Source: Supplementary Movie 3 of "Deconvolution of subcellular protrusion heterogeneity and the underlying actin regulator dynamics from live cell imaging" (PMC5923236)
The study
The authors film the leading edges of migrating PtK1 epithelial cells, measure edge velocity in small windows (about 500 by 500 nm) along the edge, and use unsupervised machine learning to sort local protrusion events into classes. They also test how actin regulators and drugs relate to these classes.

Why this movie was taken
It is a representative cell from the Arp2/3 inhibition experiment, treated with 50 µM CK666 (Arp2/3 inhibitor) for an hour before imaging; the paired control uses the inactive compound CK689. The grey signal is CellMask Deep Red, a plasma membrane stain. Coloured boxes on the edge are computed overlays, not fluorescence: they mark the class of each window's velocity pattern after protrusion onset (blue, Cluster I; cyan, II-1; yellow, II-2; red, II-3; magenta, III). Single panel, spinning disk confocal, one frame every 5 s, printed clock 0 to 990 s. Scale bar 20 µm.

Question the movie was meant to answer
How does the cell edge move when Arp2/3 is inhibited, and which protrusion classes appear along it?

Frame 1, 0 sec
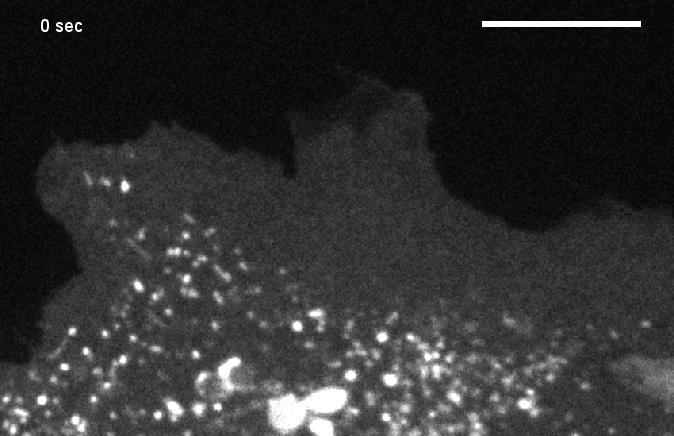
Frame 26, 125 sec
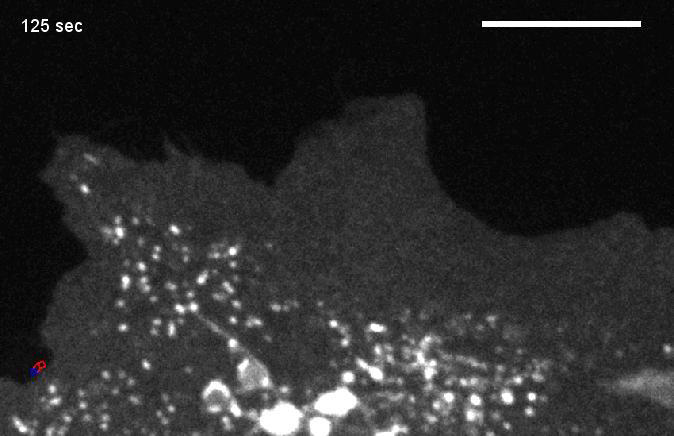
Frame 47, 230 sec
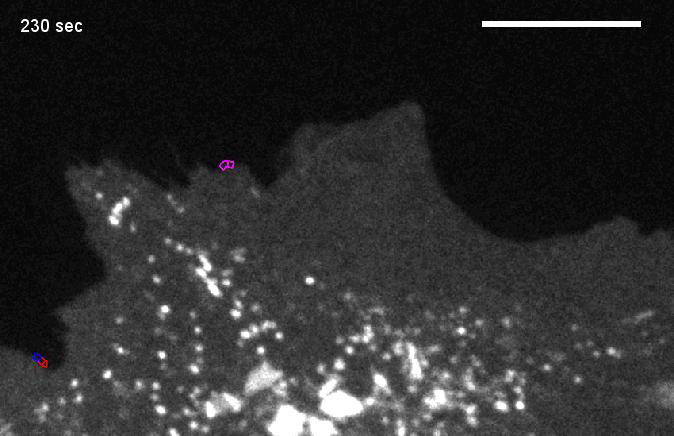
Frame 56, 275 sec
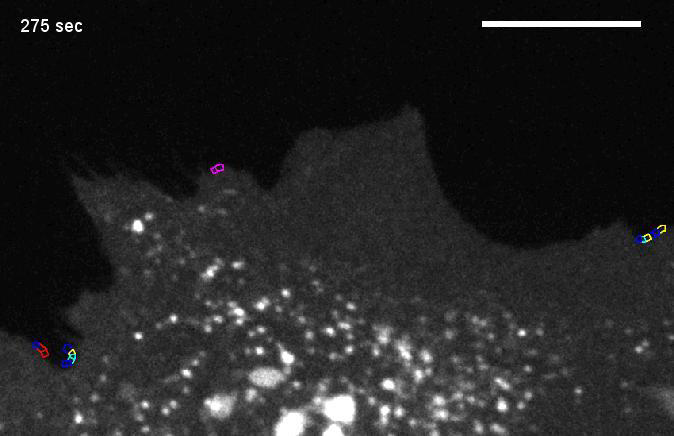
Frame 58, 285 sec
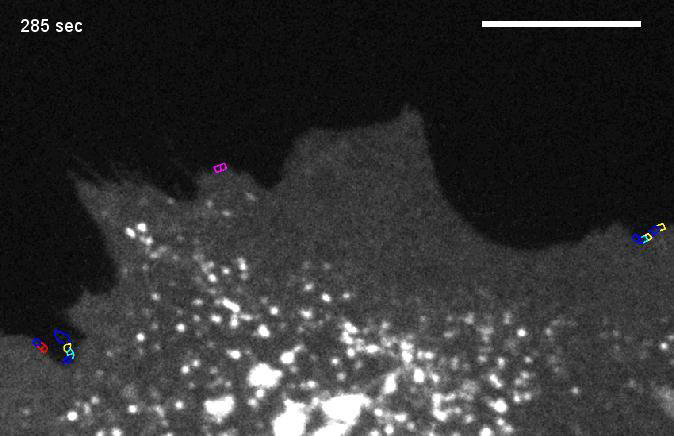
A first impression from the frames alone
A replacement lobe re-occupies the ground left by a collapsed lobe, across the region where its fibres were strung. Seen: the left lobe collapses (about frames 26-85) and leaves a comb of thin fibres. From about frame 71 a different stretch of edge, below it, spreads into the gap. By frame 199 its left flank and height are close to those of the lost lobe. Known: retraction fibres stay attached to the substrate and can carry adhesion remnants. Inference: under Arp2/3 inhibition, leftover fibres, integrin patches or deposited matrix may act as a memory that guides unbranched-actin protrusion. Chance overlap is possible because the gap is the nearest free space.

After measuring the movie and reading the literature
A cell refills the outline it lost
In one drug-treated cell a lobe collapsed, leaving thin fibres, and a neighbouring stretch of edge then refilled nearly the same outline within ten minutes, but only one of the cell's two fibre combs was refilled and a control cell also refills lost ground, so guidance by the fibres is not shown.

The tests that would decide cause could not be run here: fibre cutting, staining of adhesions or matrix, many CK666 and CK689 cells, and a longer film. What follows is one event in one CK666 cell.

Seen: a lobe collapses, leaves a comb of fibres, and a different stretch of edge takes its place. Along 64 um of outline the edge fell back a median of 8.2 um by frame 85; by frame 199 it lay on average 0.90 um from its frame 1 position, and small shifts barely improve the fit. The notch below the lobe came back. Refilling began at the lower left and swept up over the comb, covering 85% of the lost 377 um2. A fibre stayed nearly fixed, so stage drift is unlikely. The lobe was still growing when the film ended, so this is not shown to be a resting shape.

Not supported: leftover fibres guiding regrowth under Arp2/3 inhibition. Of two combs in this cell, one was refilled. The centre comb's lost ground was 4.6% re-covered and its fibre zone 1%, against 98% of the left fibre zone. The centre had about five to six minutes; over a similar wait the left patch went from 6% to 60%. Evidence for fibres is weak: 2.13 against 1.62 um/min near and away, intervals overlapping, with the order reversed closer to the outline. Refilling does not need Arp2/3 inhibition: in the single CK689 cell all 45 overlapping stretches scored recovered lost ground. It is not universal either: 9% of 107 in DMSO.

Still open: the earlier footprint may limit reach. The left edge slowed from about 2 um/min deep in the gap to 0.19 within 1 um of the old line, and the right lobe slowed further out. Against this, the right lobe crossed its old line by up to 7.4 um, and over five pooled movies edges were as slow beyond the line as at it. A protrusion that fades with distance fits too. Cells had grown two days on the glass, so ground outside frame 1 may have been visited before.

No report of the event was found in the text searched or in Fig. 2, Fig. 5 and Supplementary Fig. 6; Fig. 7 was not opened. Nearest known: cells confined to their own footprints (PMC8257581) and daughters refilling the mother's outline along fibres (PMC7614879). What remains is a neat single case of a known kind.

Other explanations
(1) Fibre guidance, about 7%. For: left edge already advancing, more than 3 um inside: 2.13 um/min near fibres (CI 1.64-2.60) vs 1.62 away (1.05-2.15), overlapping; advancing points 2.77 vs 2.03 and 2.74 vs 2.07; left fibre zone 98% refilled vs 70% of fibre-free ground. Against: order reverses at 1.5-3 um (1.25 vs 1.67); all points at 6-20 um inside are equal (0.55 vs 0.59); the centre comb is 1% refilled and its edge retreats faster near fibres (-1.02 vs -0.49); 1 of 2 combs. (2) Footprint limits reach, about 15%. For: left next speed falls to 0.59 (0.25-0.89) at 1-3 um and 0.19 (-0.13 to 0.45) within 1 um of the outline, stall 48%; overshoot at most 1.9 um; all left points beyond the line drift back at -0.50. Pooled over five movies, adjusted speed near the line is 0.45 um/min lower (0.25-0.65) and stalling 0.07 higher (0.01-0.12). Against: slowing beyond the line is as large (-0.43; stalling +0.08), so the line itself is not special; slowing begins before it; right lobe crosses at 1.42 (0.68-2.24); DMSO edges over 3 um beyond stall no more (20%) than deep inside (19-21%). (3) Film happened to end at the match: not excluded. (4) Drift, repeats, overlay artefact: no support.

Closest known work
Nearest, PMC8257581 (opened, passages): MDCK cells leave fibronectin and laminin footprints, run within visited ground and reverse near its edge. Same: re-use of former ground, slowing near its limit. Differs: hours, whole-cell motion, no fibres or Arp2/3 inhibition. PMC7614879 (opened, passages): daughter cells respread along retraction fibres to refill the mother's footprint, scored by Jaccard index; same idea, but after division. PMC4167701 (opened, passages): lamellipodia overrun filopodial beta3-integrin adhesions and stop at their distal ends; no collapsed lobe. PMC4072770 (abstract only): Arp2/3 inhibition reduces adhesion assembly while protrusion continues. Left as new: only one example, in minutes and without cell rounding, of a neighbouring lobe reaching a lost lobe's outline under CK666.

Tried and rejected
Faster advance near fibres: small, overlapping, reversed near the outline. Faster advance over covered ground at the right lobe: all advancing points 2.26 vs 2.15 um/min; already-advancing points 2.04 (1.60-2.41) covered vs 1.23 (0.40-2.08) at 1-3 um beyond and 0.36 (-0.30 to 0.93) further out, the latter two in the direction of a footprint effect but also of a protrusion running out. A stop specific to the old line: first pass showed stall peaks, which slow edges produce by selection; after requiring a 2 um excursion and adjusting, the slowing was as large beyond it. Phase-correlation drift check void (a fixed mask forces zero), replaced by fibre position. A regression run returned nothing, rerun at half resolution; the pooled model mixes drugs and omits the untreated movie. No chance test of the outline match.

